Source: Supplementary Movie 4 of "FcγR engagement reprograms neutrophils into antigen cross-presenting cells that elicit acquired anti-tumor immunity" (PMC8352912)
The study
The authors treat mouse neutrophils with immune complexes (ovalbumin bound by anti-ovalbumin antibody, Ova-IC), which engage Fcγ receptors, culture them with GM-CSF for 3 days, and test how the resulting cells behave and whether they affect T cells, in culture and in mice.

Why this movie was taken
It is part of the tests in living animals. RFP-expressing, Ova-IC-treated neutrophil-derived cells (red) were injected into the hind footpad of a wild-type C57Bl/6 mouse. GFP-expressing OT-I CD8+ T cells (green), whose receptor recognises an ovalbumin peptide, had been injected intravenously 30 min earlier. On day 3 the popliteal lymph node, which drains the footpad, was imaged by two-photon intravital microscopy in the anaesthetised mouse. A vascular dye (Qtracker 655) was also given; the paper does not say whether it is displayed here. Single panel; about 1.4 s per frame for 10 min (printed clock). Scale bar 15 µm.

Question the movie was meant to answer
What do the transferred red cells look like in the lymph node, and how are the green T cells distributed and moving relative to them over time?

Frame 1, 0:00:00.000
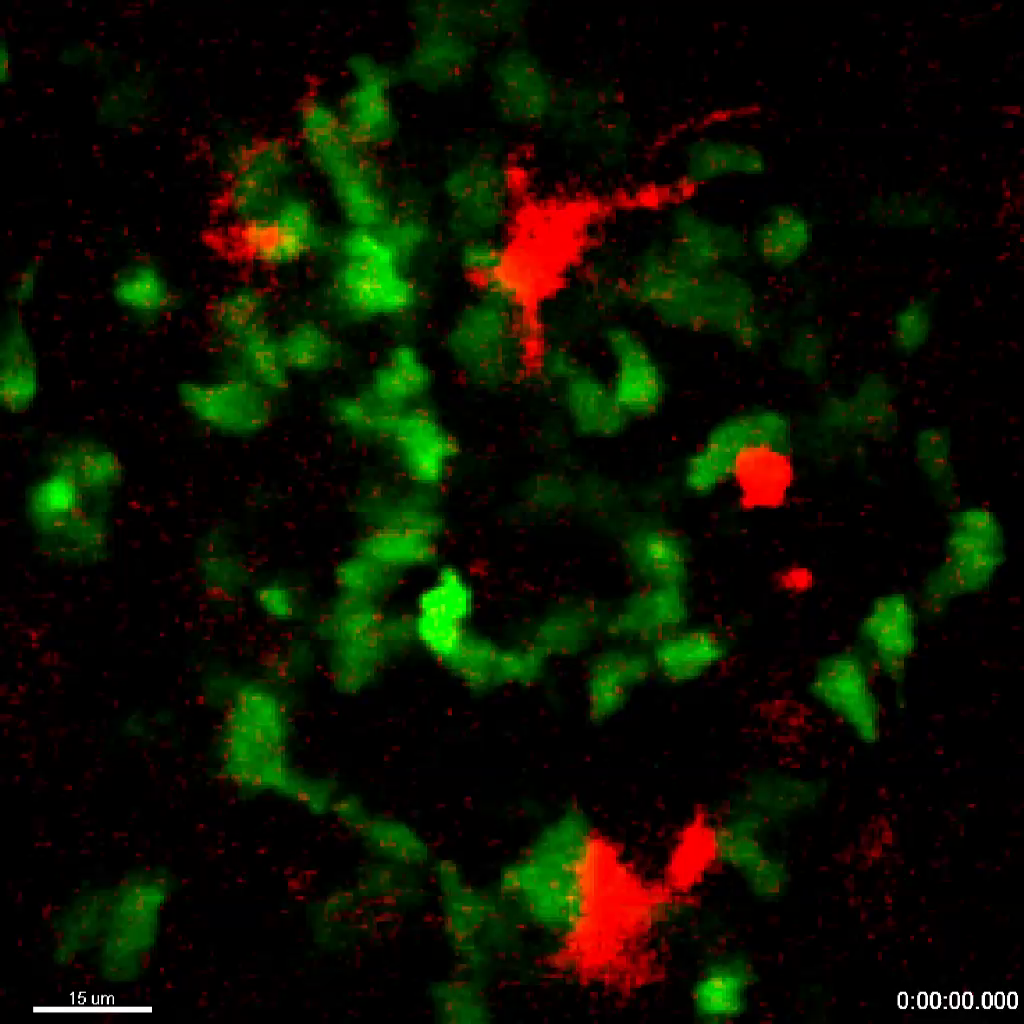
The popliteal node is where material and cells draining from the footpad meet T cells arriving from blood. In other work, naive CD8+ T cells crawl through this tissue scanning dendritic cells for peptide on MHC class I; recognition slows or arrests them, and by days 2-3 primed cells often move again and divide. Here the RFP+ cells began as neutrophils that met ovalbumin immune complexes through Fcγ receptors, so they could carry ovalbumin and might present its peptide to OT-I cells. The movie tests whether they look and behave like presenting cells.

On day 3, RFP+ cells are in the node, presumably having migrated from the footpad. One has a broad body and several arms, the longest reaching well over a cell diameter, a dendritic-cell-like form unlike a compact neutrophil. Another, near the lower edge, is large and irregular, with a stout lobe. A third RFP+ body is round, about 7 µm across, and may be an unspread or dying cell.

OT-I cells are numerous, many elongated or bent as crawling T cells are. Several abut RFP+ cells: one curves around the round body, another lies against the lower cell. Many others have no visible RFP+ partner. One frame cannot separate stable contacts from passing ones, or from cells overlapping in depth.

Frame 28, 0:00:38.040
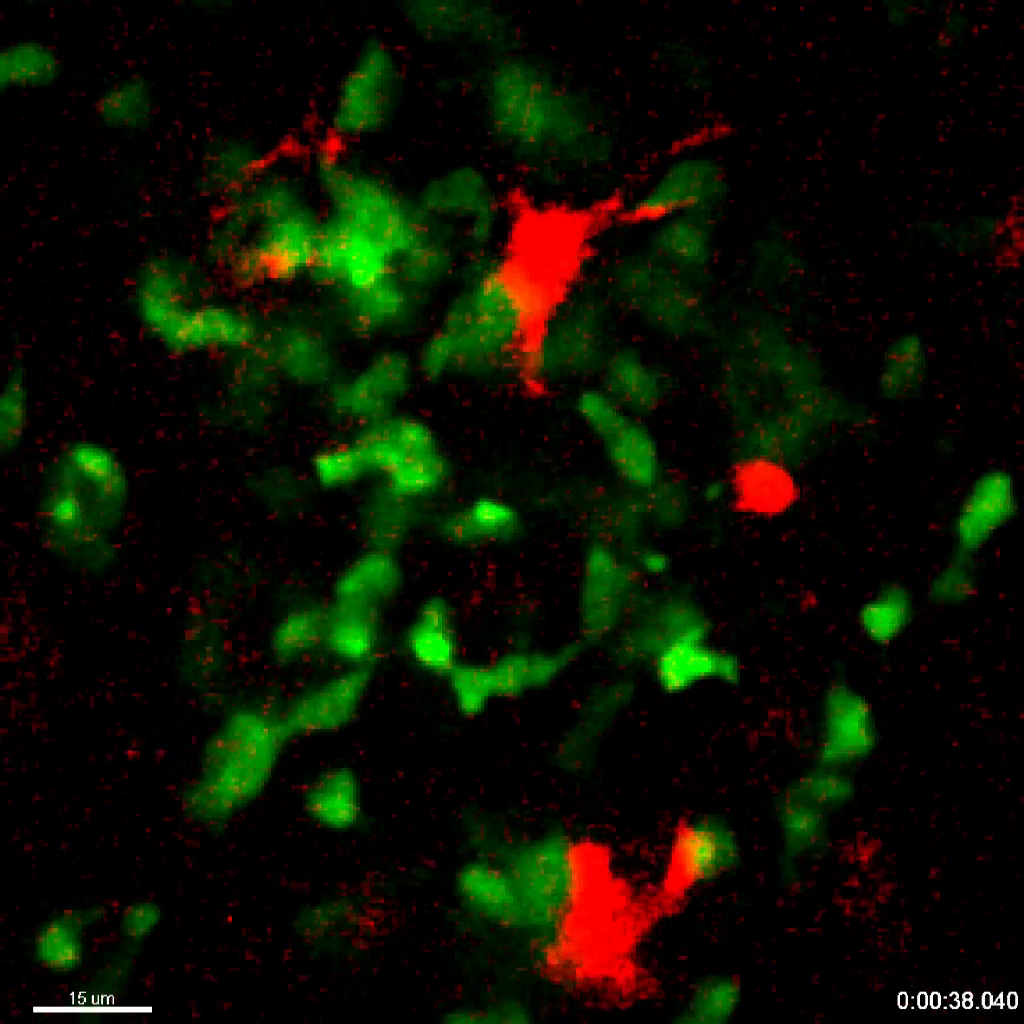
The OT-I cells are crawling while the RFP+ cells largely hold their ground. In 38 seconds one bent T cell below the branched RFP+ cell straightens and advances about 7 µm, about 11 µm/min, close to the 12-15 µm/min reported for T cells scanning lymph nodes (PMC6743022). Other T cells reshape with little net movement, so the population is not uniformly fast or arrested.

Contacts differ too. The T cell curved around the round RFP+ body fades within about 20 seconds, by crawling off or leaving the imaged depth, so that encounter was brief in this view. A broad T cell stays against the large lower RFP+ cell, while another comes to overlap the tip of its lobe. Beside the branched cell, one T cell remains at the base and another now overlaps the tip of a side arm.

The branched cell's body stays put. Its longest arm steadily dims over the same half minute, so it is either thinning or slipping out of the imaged depth; a steady loss of T-cell signal beside the lower cell fits some change of depth. Shifting side arms could let a nearly stationary cell meet passing T cells, but proximity alone does not show antigen recognition.

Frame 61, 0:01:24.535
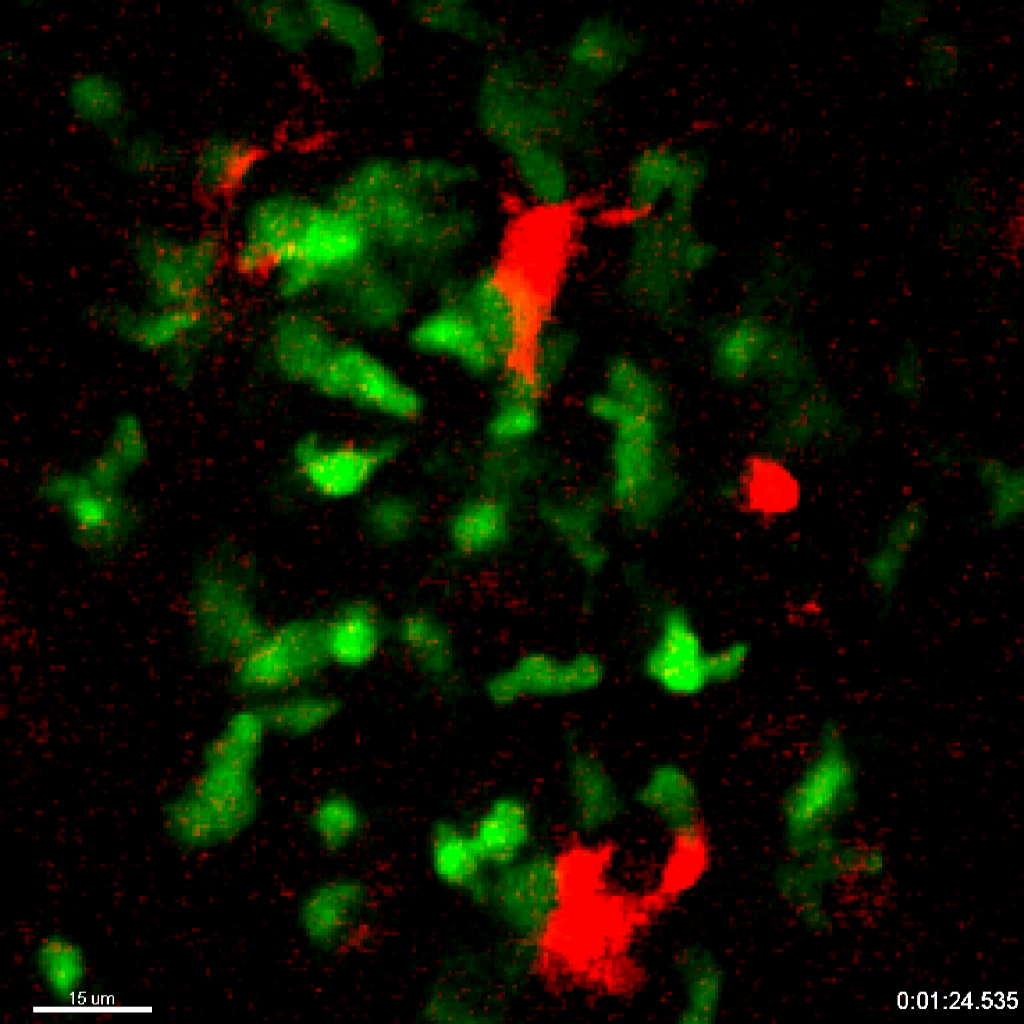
The branched RFP+ cell gathers T cells at several points of its surface while its body stays anchored. A T cell remains against its base, changing shape without leaving, so this association has lasted well over a minute. The T cell at its side-arm tip is still there, a dim T cell descends onto its upper end, and another appears at the tip of the lower arm about halfway through the interval. Some of these may only overlap in depth, and one arrival does not show that the arm catches passing cells.

At the large lower RFP+ cell, the T cell overlapping the lobe tip slides off it in small steps and now sits just beyond, still touching: this is one cell shifting its position. A broad T cell keeps to that RFP+ cell's other flank throughout. Outside it, T-cell signal resolves into two bright rounded bodies, more likely one bent cell or a neighbour entering the imaged depth than a division.

Elsewhere a T cell with no visible RFP+ partner barely moves while others crawl on, so slow movement alone does not indicate recognition. The round RFP+ body stays compact and armless, which fits an unspread or dying cell.

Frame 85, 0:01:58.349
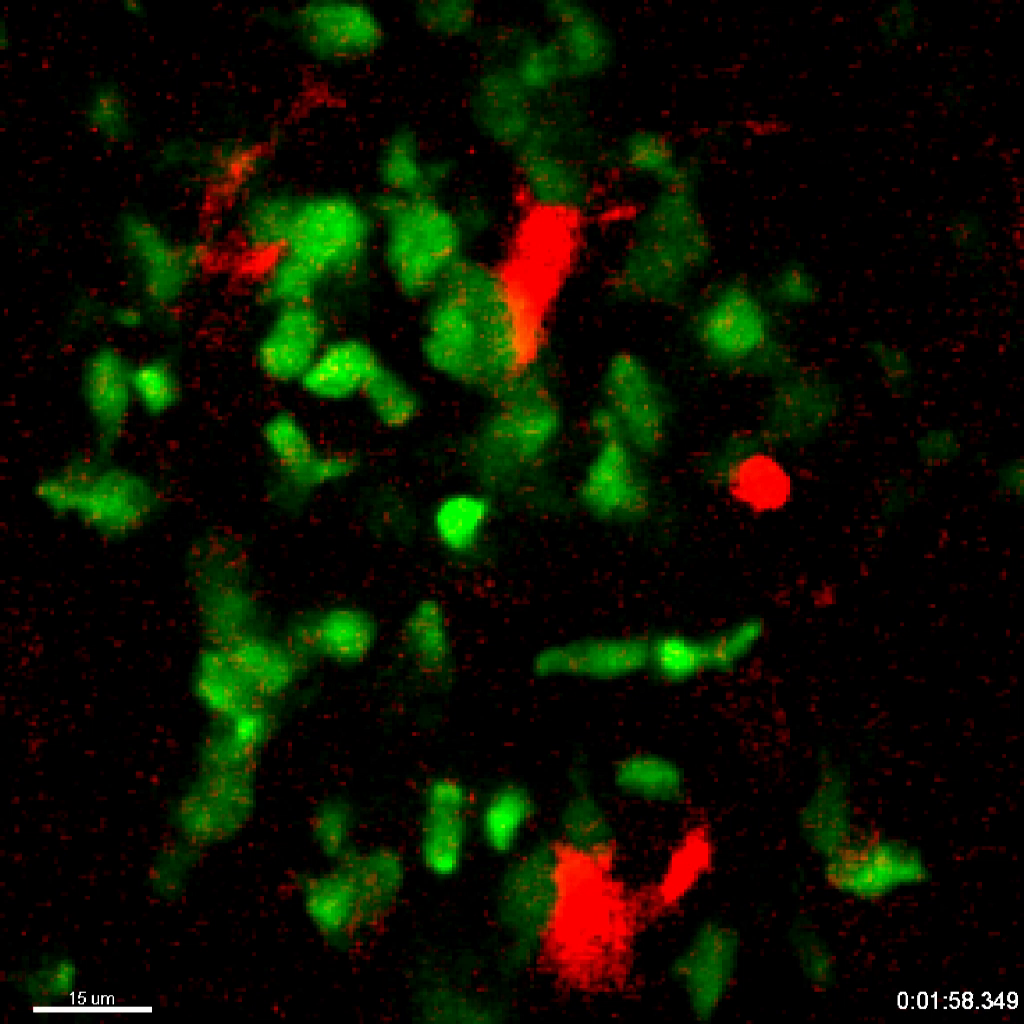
The T cell at the base of the branched RFP+ cell is still attached after another half minute, and so is the broad T cell on the lower RFP+ cell's flank; T-cell signal has stayed at both places since the start, the most durable associations so far. Another dim T cell settles onto the lower cell's upper edge. Other encounters loosen: the T cell beyond the lower cell's lobe flattens and draws away, leaving a gap. The branched cell's lower arm looks shorter and the T cell at its tip fainter, but the imaged depth jumped for about ten seconds midway, with cells across the whole field changing together, so neither retraction nor release is certain.

The paired rounded T-cell bodies beside the lower RFP+ cell now stand clearly apart, favouring two neighbours over one bent cell. Between the RFP+ cells, an elongated T cell advances to meet another T cell at roughly 10 µm/min, so close apposition also occurs without an RFP+ partner.

Thin RFP+ strands persist beside a T-cell cluster near the branched cell, probably dendrites of a cell centred at another depth.

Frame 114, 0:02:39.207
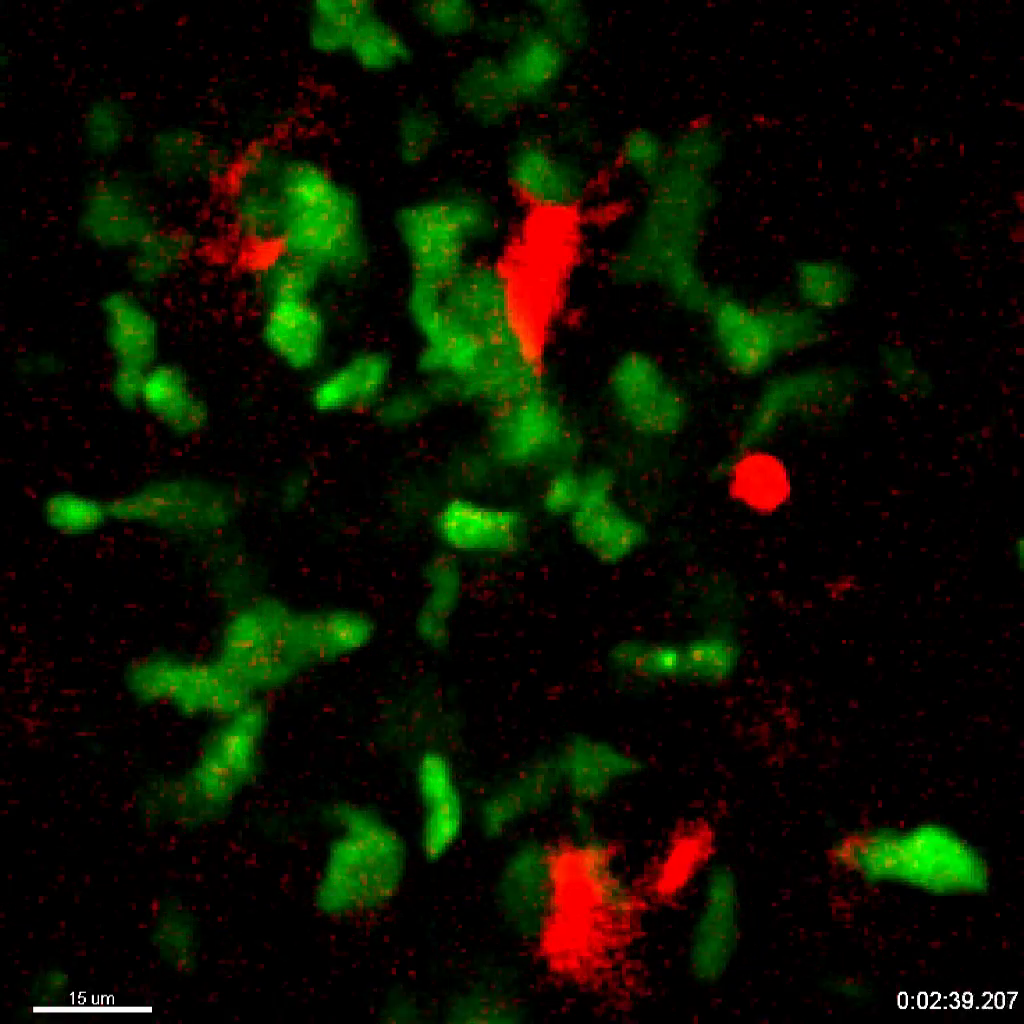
The OT-I cells near the branched RFP+ cell stay clustered while T cells elsewhere crawl on. The T cell at its base remains, and a neighbour stretches down until the two signals merge along that flank, so several T cells may now share this cell, although overlap in depth could look the same. T cells also stay against the RFP+ strands nearby. Clustering fits antigen presentation but does not prove it.

At the lower RFP+ cell, the T cell that left the lobe does not simply depart. It drifts across above the body and for about 20 seconds a thin process links it to T-cell signal on that cell's upper edge, then thins. Meanwhile one of the paired T-cell bodies stretches out to meet it while the other elongates separately, confirming that the pair were two cells. The broad T cell on the flank stays. Farther off, one T cell travels 6-7 µm (roughly 10 µm/min) while its rear still adjoins a faint RFP+ patch. Between the RFP+ cells, a compact T cell elongates to about 10 µm, probably repolarising to crawl, so a round shape need not mean lasting arrest.

A dim, elongated T cell reaches the unchanged round RFP+ body, perhaps only passing.

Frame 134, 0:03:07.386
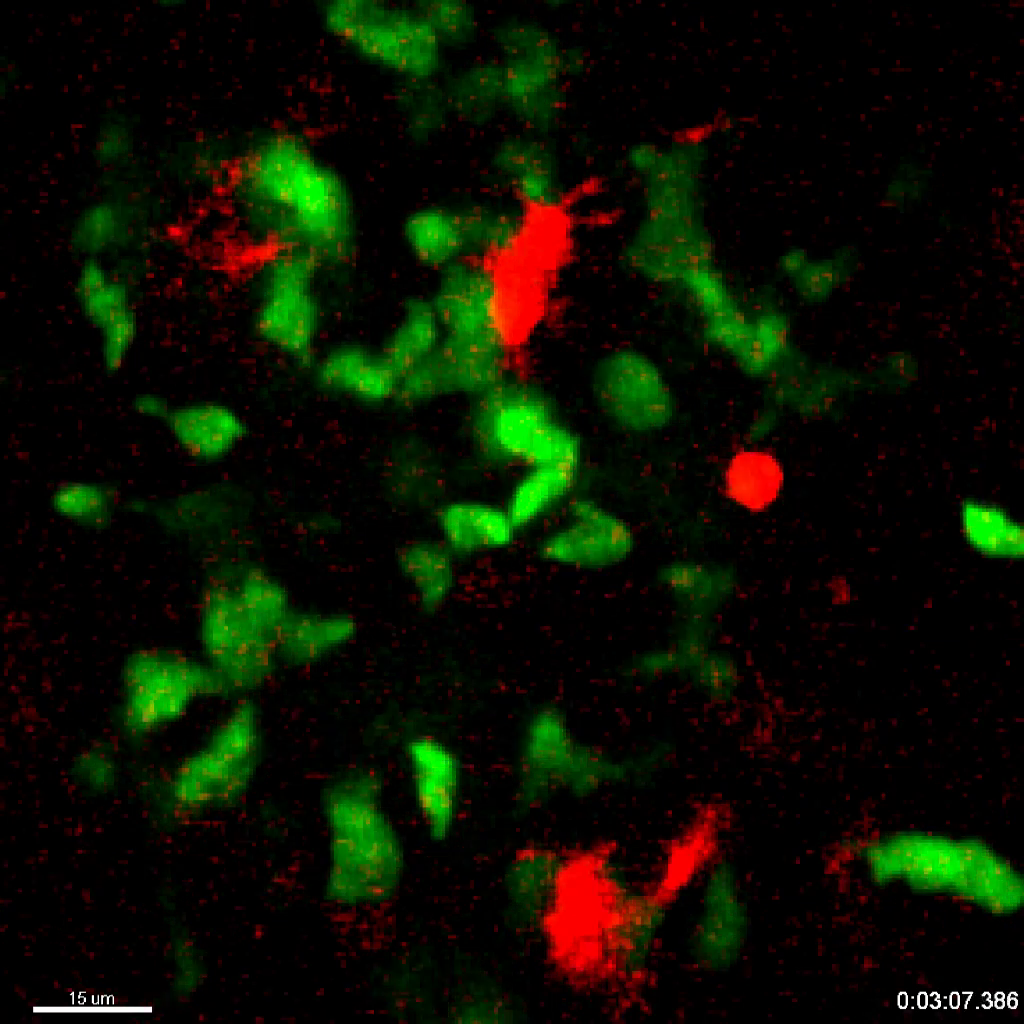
The T-cell cluster around the branched RFP+ cell is turning over rather than locking into one stable group. The merged signal on its flank resolves into several cells: the long outer T cell draws up into a compact body a few micrometres off the RFP+ surface, while a broad T cell stays pressed against it. T cells have therefore occupied this flank for about three minutes, although crowding prevents certainty that the same one stayed throughout. Below, the RFP+ cell's pointed lower end becomes blunt, while bright T cells bend into a chain beneath it, probably partly by moving into the imaged depth.

Elsewhere, one T cell covers 5-6 µm (about 12 µm/min) with a thin tail behind it, probably the uropod of a polarised crawling cell. Another stretches to nearly 20 µm and pulls away from its faint RFP+ patch. The dim T cell near the round RFP+ body loses its apparent contact, supporting a passing encounter. T cells also remain beside the RFP+ strands, so long and short associations coexist.

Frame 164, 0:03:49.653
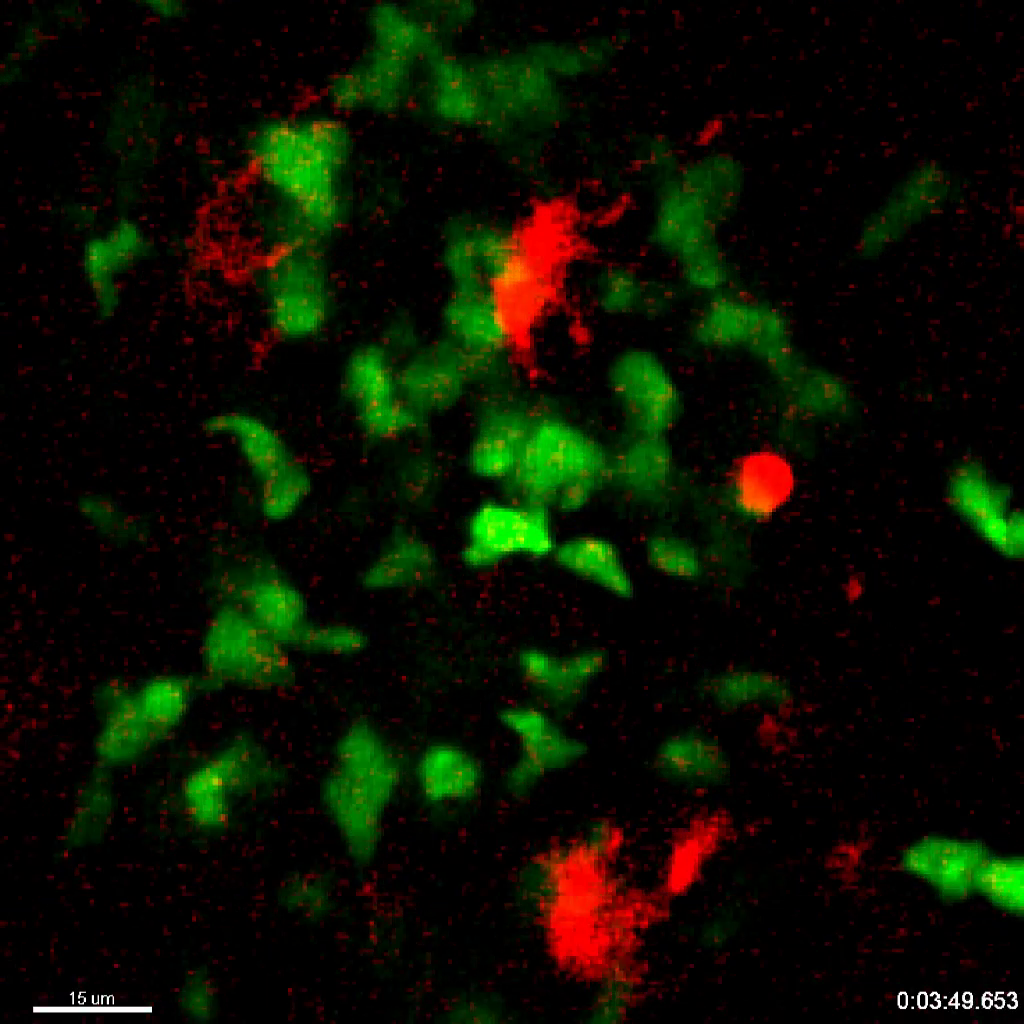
The T cells stay gathered along the branched RFP+ cell's flank, and the contact zone extends upward. The compact outer body dims as thin T-cell signal reaches back to the RFP+ surface, and by the end T cells line most of that side. GFP and RFP now overlap there, consistent with tight apposition or with one cell lying over the other, and not evidence of fusion or transfer. The RFP+ cell pushes a short arm from its opposite side while its body holds position, so it is still probing.

The T-cell chain below breaks up within about 20 seconds: its linking segment draws into the lower cell, leaving separate, reshaping cells. That chain was therefore a transient contact. Away from the RFP+ cells, the tailed T cell lengthens into a crescent and advances about 9 µm (roughly 12 µm/min).

T cells beside the lower RFP+ cell fade, by leaving or changing depth, whereas those beside the RFP+ strands remain. Slight overlap at the round body's edge suggests another T cell grazing it.

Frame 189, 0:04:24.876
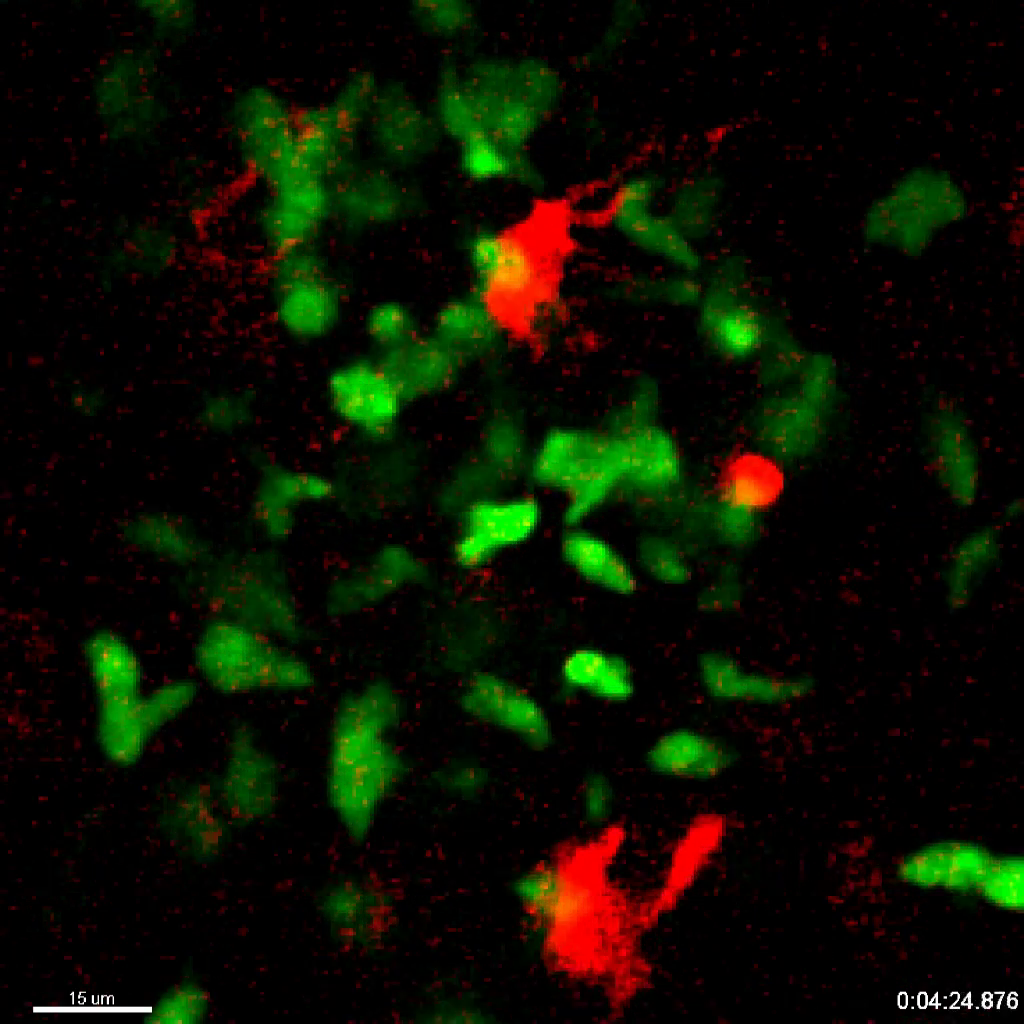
The T-cell lining along the branched RFP+ cell thins while a new meeting point forms at its arms. T cells separate from the lower flank, leaving a small rounded GFP+ body overlapping the RFP+ surface, so whether the long-lived partner is the same cell remains uncertain. On the other side, thin arms now stretch well beyond the RFP+ body, and a T cell narrows until its tip abuts one. Both cells probably contribute to this encounter: the arm probes as the T cell repolarises.

The lower RFP+ cell's lobe is visibly joined to its body again, as it was at the start, so the gap in between was an arm thinning or dipping out of the imaged depth. GFP signal returns on that cell's flank.

T cells also make RFP-independent contacts: below the branched cell, two touch for several seconds and part, then one sends a thin process toward another neighbour. Nearby, one advances about 7 µm (12 µm/min) as another compacts. T-cell signal lingers beneath the round RFP+ body, so that encounter outlasts a brief graze.

